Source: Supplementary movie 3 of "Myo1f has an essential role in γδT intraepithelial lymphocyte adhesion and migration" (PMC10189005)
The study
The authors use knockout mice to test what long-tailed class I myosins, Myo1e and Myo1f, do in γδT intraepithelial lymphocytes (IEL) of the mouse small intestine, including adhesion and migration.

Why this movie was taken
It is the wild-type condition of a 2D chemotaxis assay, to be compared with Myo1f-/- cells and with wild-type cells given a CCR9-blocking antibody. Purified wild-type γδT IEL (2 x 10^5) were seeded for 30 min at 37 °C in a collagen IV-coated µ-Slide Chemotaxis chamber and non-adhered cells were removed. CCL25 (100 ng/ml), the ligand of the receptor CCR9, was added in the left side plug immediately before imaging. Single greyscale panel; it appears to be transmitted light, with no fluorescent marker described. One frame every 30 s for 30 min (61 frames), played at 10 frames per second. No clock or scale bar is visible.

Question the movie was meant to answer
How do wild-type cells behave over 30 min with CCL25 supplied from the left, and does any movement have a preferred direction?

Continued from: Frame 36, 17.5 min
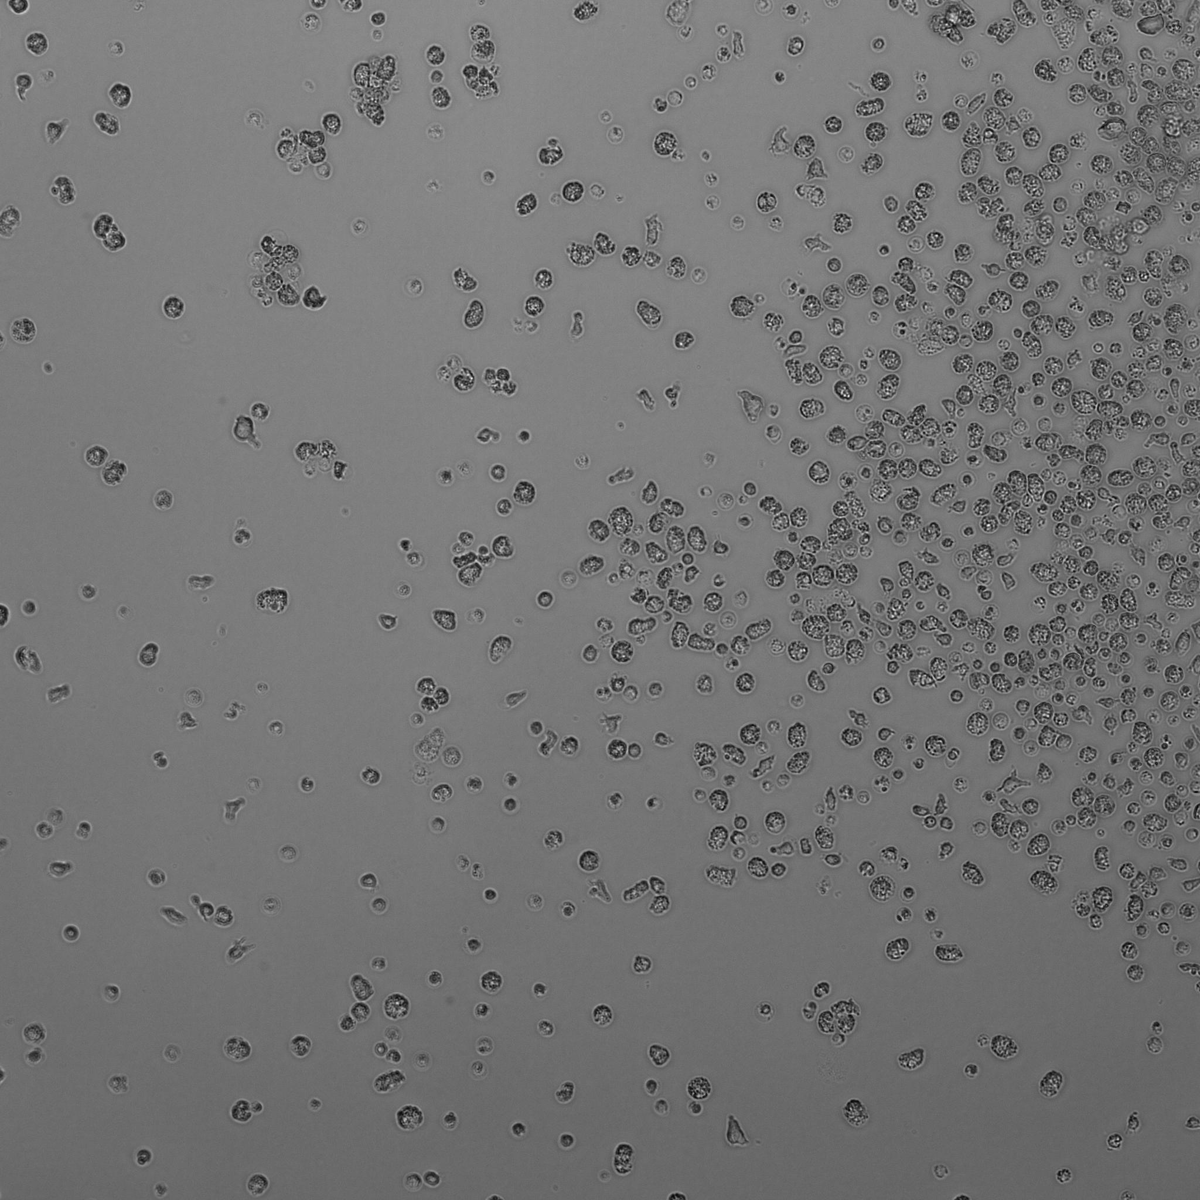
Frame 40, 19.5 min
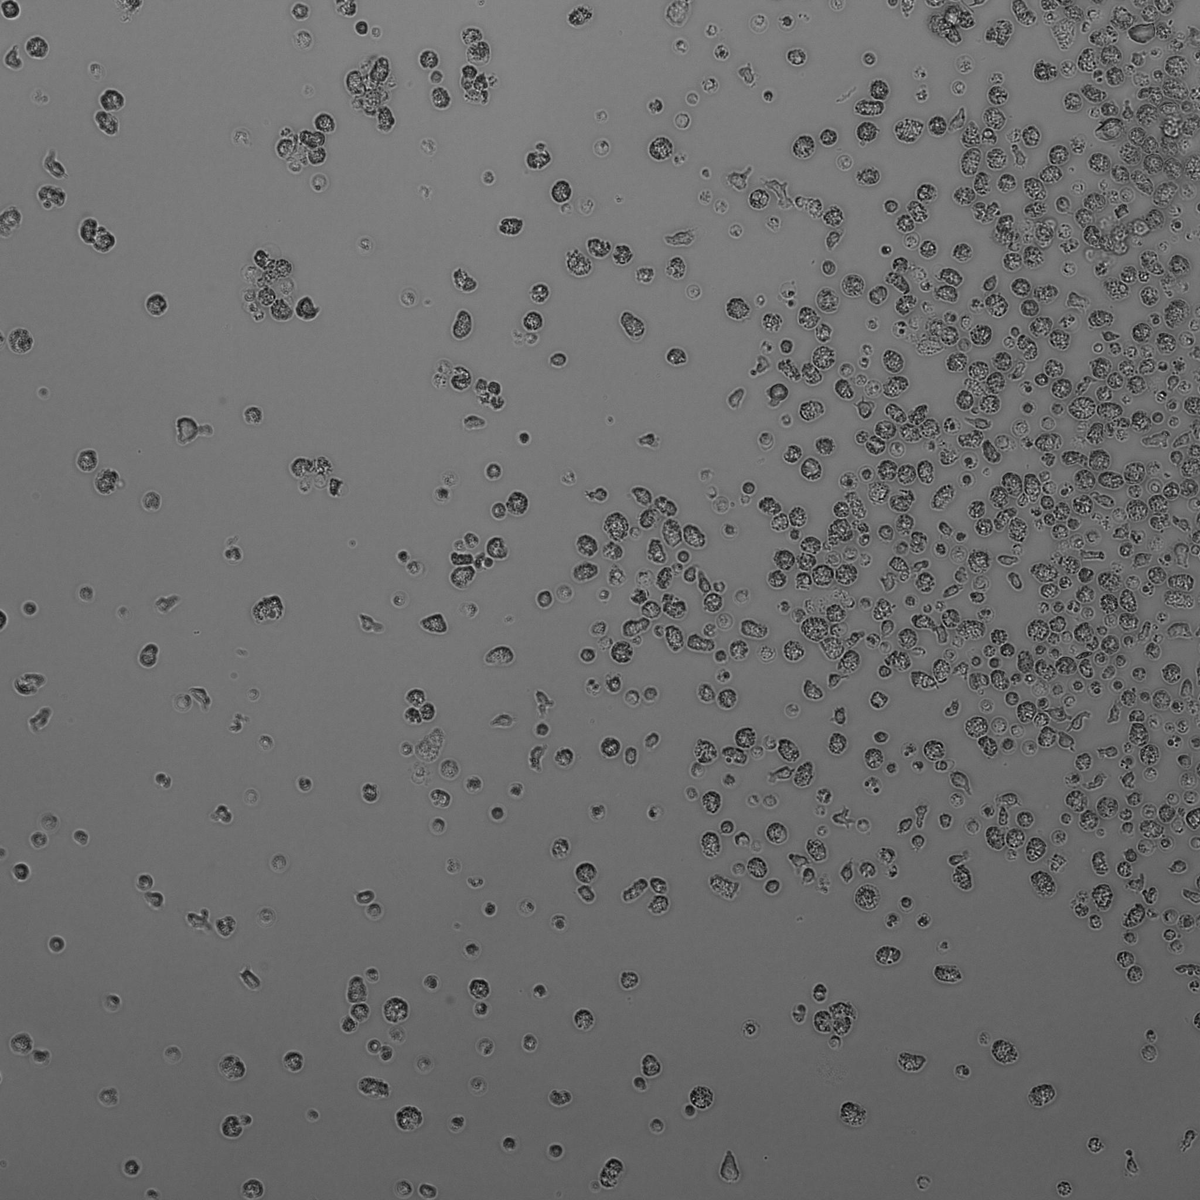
The cells can hold a polarised course for minutes, but different cells hold opposite ones. The large tailed cell now makes its steadiest run, about two body lengths toward CCL25 with its thin tail trailing, well beyond its round neighbour's shift. A pale oval cell also leaves the crowd's edge and crawls obliquely toward the source. Nearby, however, a small tapered cell crosses the gap the other way to join the crowd, an elongated cell moves over a body length away from CCL25, and another goes mainly crosswise.

The crowd-edge cell keeps retreating: it flattens, splits its outline into corners, then contracts into a dark, round body almost a length farther from the source. Myosin II contraction or lost adhesion beside the crowd could explain the rounding.

Most granular cells drift less than half a diameter without polarising. One sustained approach fits CCR9 steering, but equally active retreats argue against a uniform response.

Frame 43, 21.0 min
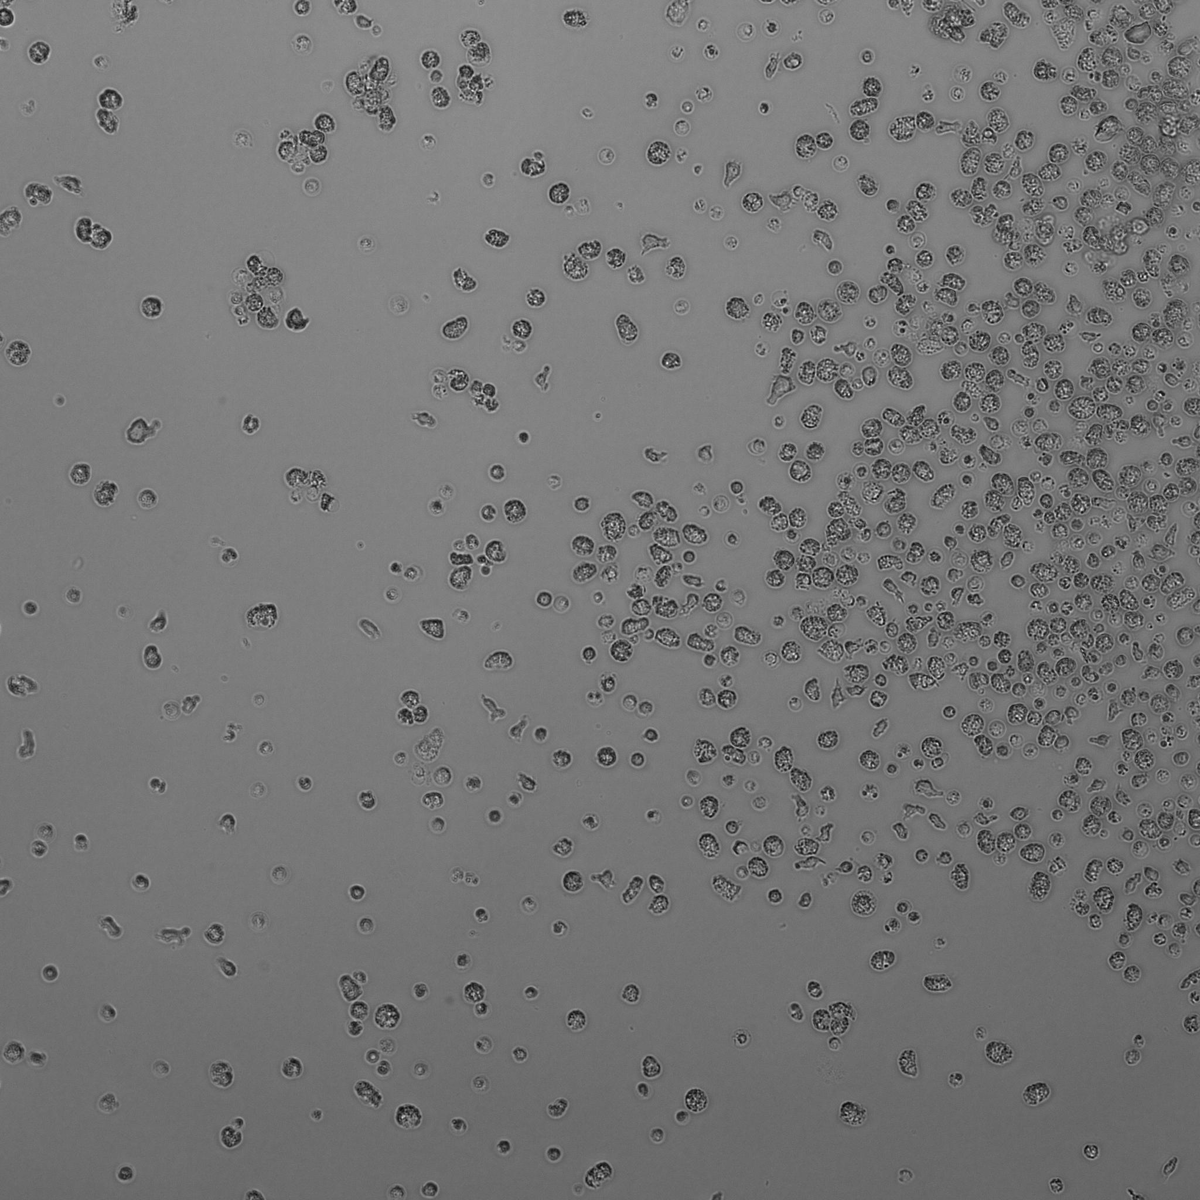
The crowd-edge cell's rounding was a brief contraction, not a lasting loss of adhesion: within 30 s it spreads again into a pronged sheet, then becomes a slanted taper and finally a wedge. Its centre barely moves through all this, so its retreat has stalled while actin protrusion and contraction continue without a stable front.

The large tailed cell shows the opposite, extending its run by one and a half to two body lengths toward CCL25 while its tail shortens. A pale elongated cell in the upper gap first compacts with little travel, then sends a broad front toward the source, gaining most of a body length. A small tapered cell leaves the crowd and crawls steadily for over two lengths, mostly crosswise but with some approach.

Switching still runs both ways: one small tailed cell rounds within a minute and stays round, while a round one grows a tail. Granular cells only drift slightly. The approaching tracks fit CCR9 steering, but these few cells cannot rule out random persistence.

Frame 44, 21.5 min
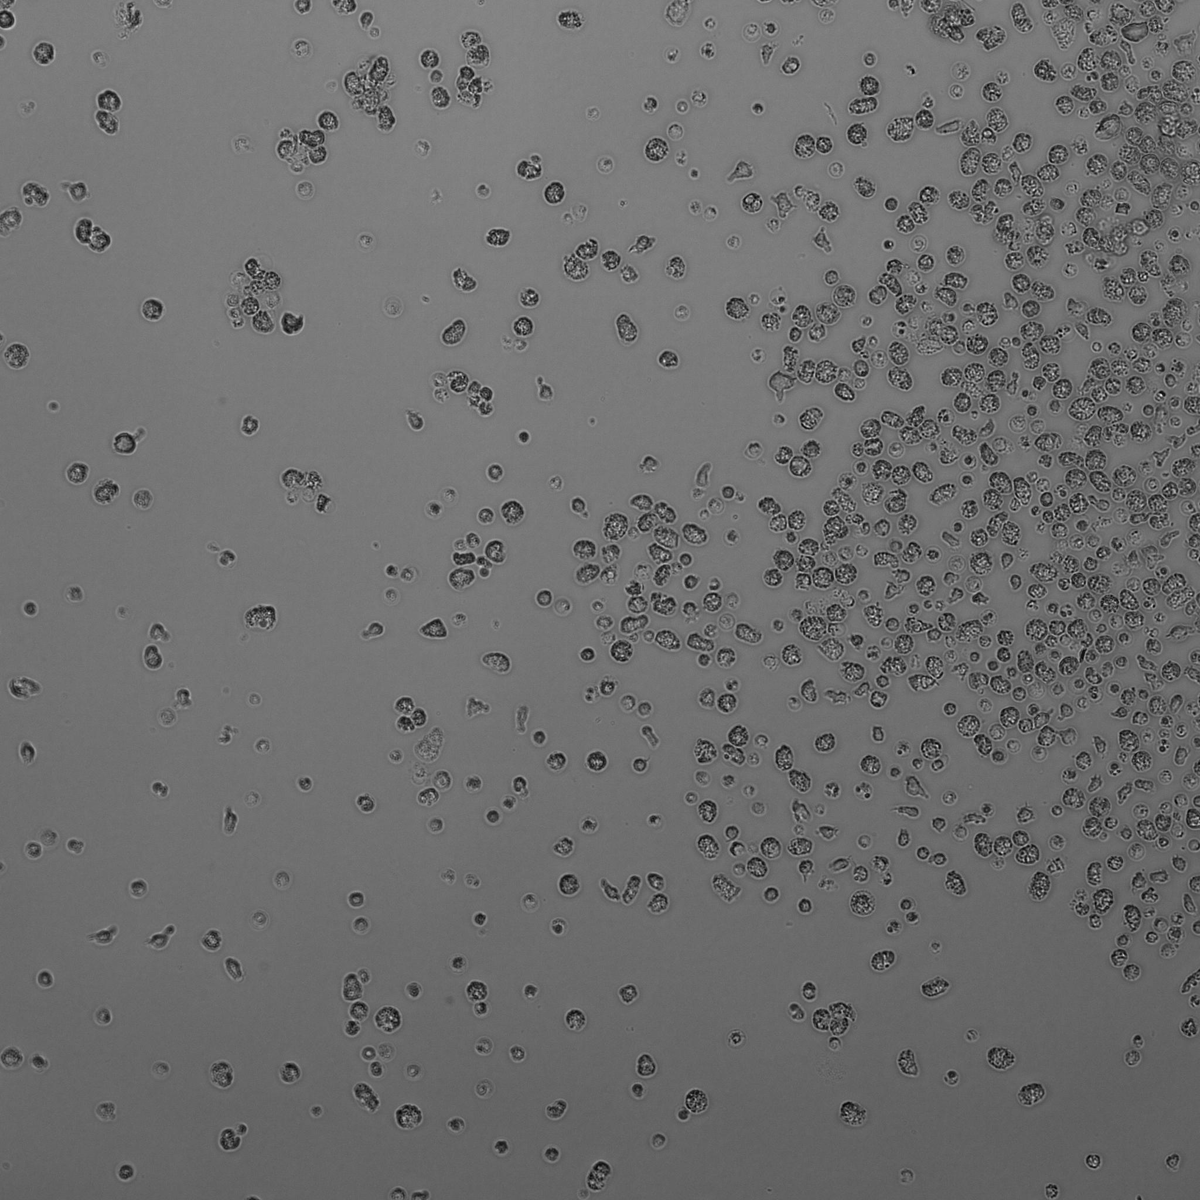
The polarised cells are again trading shape for position. The crowd-edge cell widens from a wedge into a broad dome and draws its narrow end into a short stub, while its centre hardly shifts. It is still protruding and contracting without a lasting front, so its stall now extends over several shape cycles.

The large tailed cell keeps going, about half a length obliquely toward CCL25. Its body becomes rounder and darker and its tail is thinner, as though the rear remains attached while the body contracts forward.

Neighbours do not share this course. A small pronged cell in the gap probably stretches into a long, curved form and moves more than its former length crosswise. A spiky cell within the crowd swings from across the gradient to along it, almost in place. A pronged cell in the sparse region advances about a body length toward the source. Granular cells mostly stay round and barely drift, so the evidence for CCR9 steering is unchanged.

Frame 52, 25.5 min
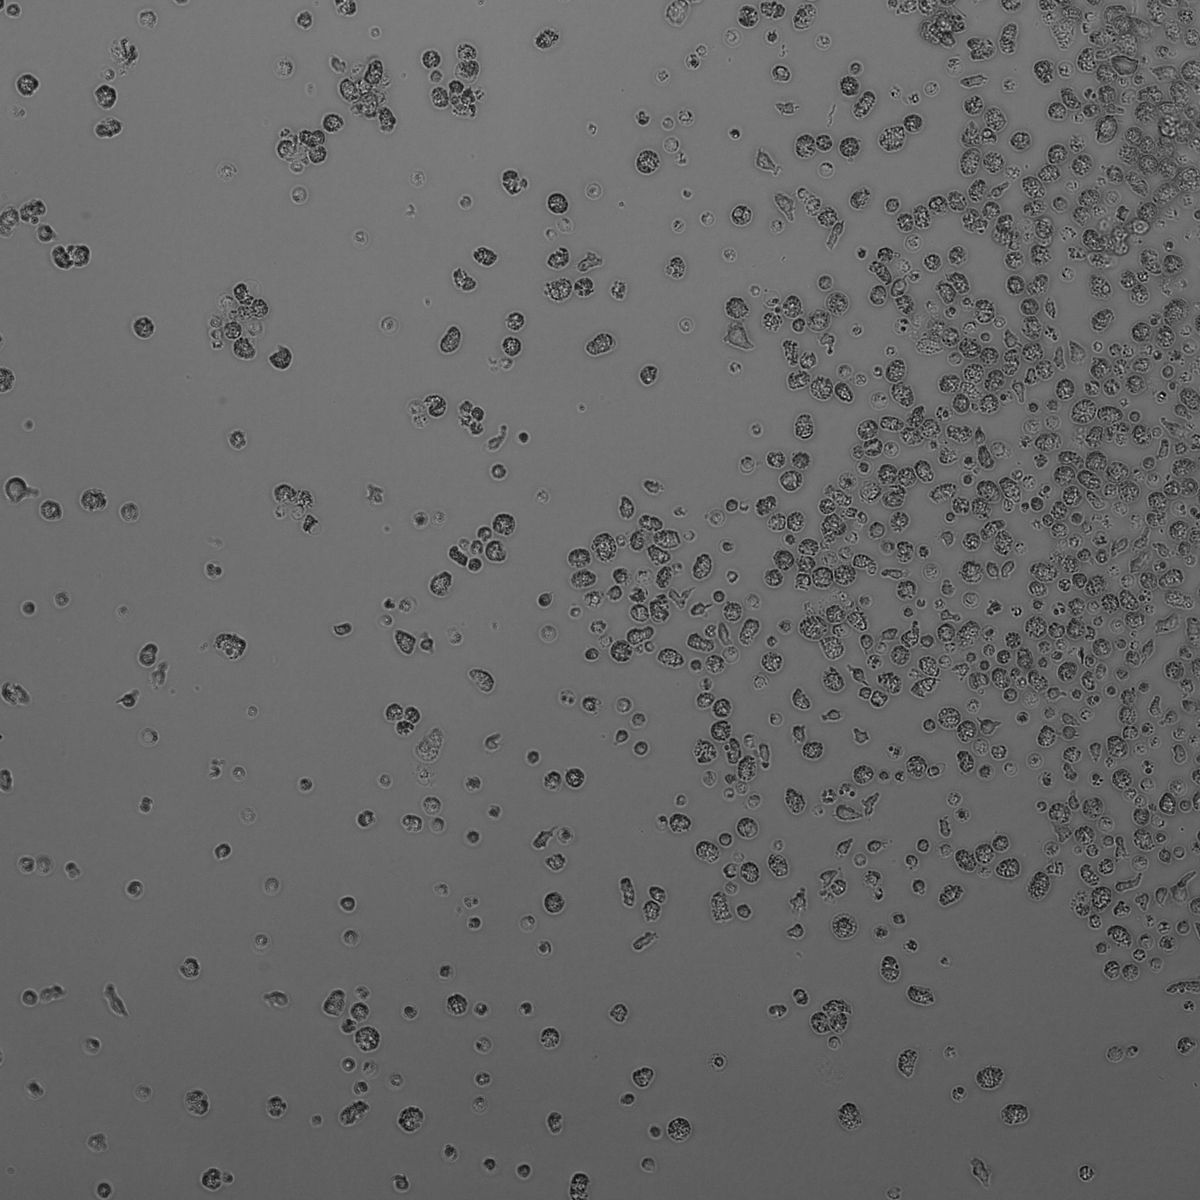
The crowd-edge cell ends its stall and commits to a new heading toward CCL25, part of the strongest set of approaches so far. It tapers by 23.0 min, spreads again, then advances as a broad triangle, gaining about one and a half body lengths obliquely toward the source and against the round cells' sideways tilt. It ends against a round cell that has not moved, so drift cannot explain its step; probably one actin front finally outcompeted the others.

The large tailed cell travels about four lengths almost without pause, its tail behind it and round neighbours overtaken. A small tailed cell in the gap goes over two lengths obliquely toward CCL25 past a stationary round cell, and another exceeds its drifting neighbours.

A tapered cell in the upper gap instead appears to move away, then partly return. Several sustained approaches now favour CCR9 steering more than before, but without reversed-gradient or CCR9-blocked comparison, persistent random crawling plus flow remains possible.

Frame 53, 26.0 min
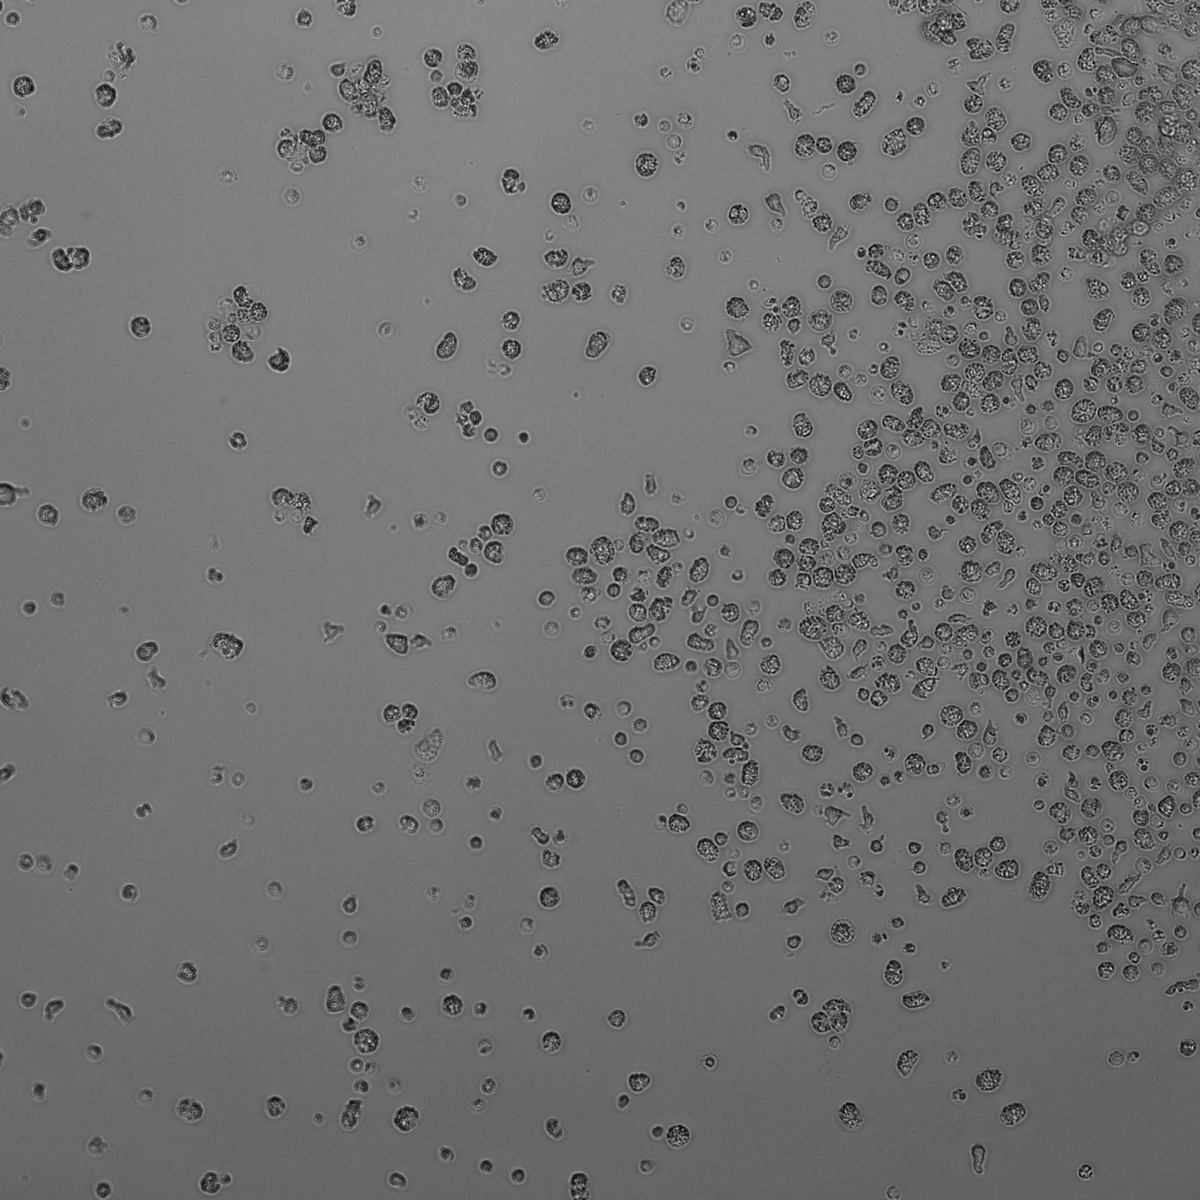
The polarised cells mostly remodel rather than travel in this half minute, so the run of approaches is not extended uniformly. The crowd-edge cell draws back its narrow end from the round neighbour it met and swings into a sharp-cornered triangle, shifting only about a quarter of a length, mostly crosswise. Its advance has paused, probably because the blocked front lost out to actin protrusions at other corners.

Other switches go in opposite directions. The small tailed cell in the gap appears to pull into a compact, dark, round body, while a dark oval in the sparse region flattens into a pale, pronged sheet as it edges toward CCL25. An oval cell above the leading group turns about a right angle almost in place.

The large tailed cell, now at the limit of the field, still advances about half a length with its tail behind. A pale cell nearby also approaches, trailing a new tail, but two elongated cells low in the sparse region move mainly crosswise. Evidence for CCR9 steering is unchanged.

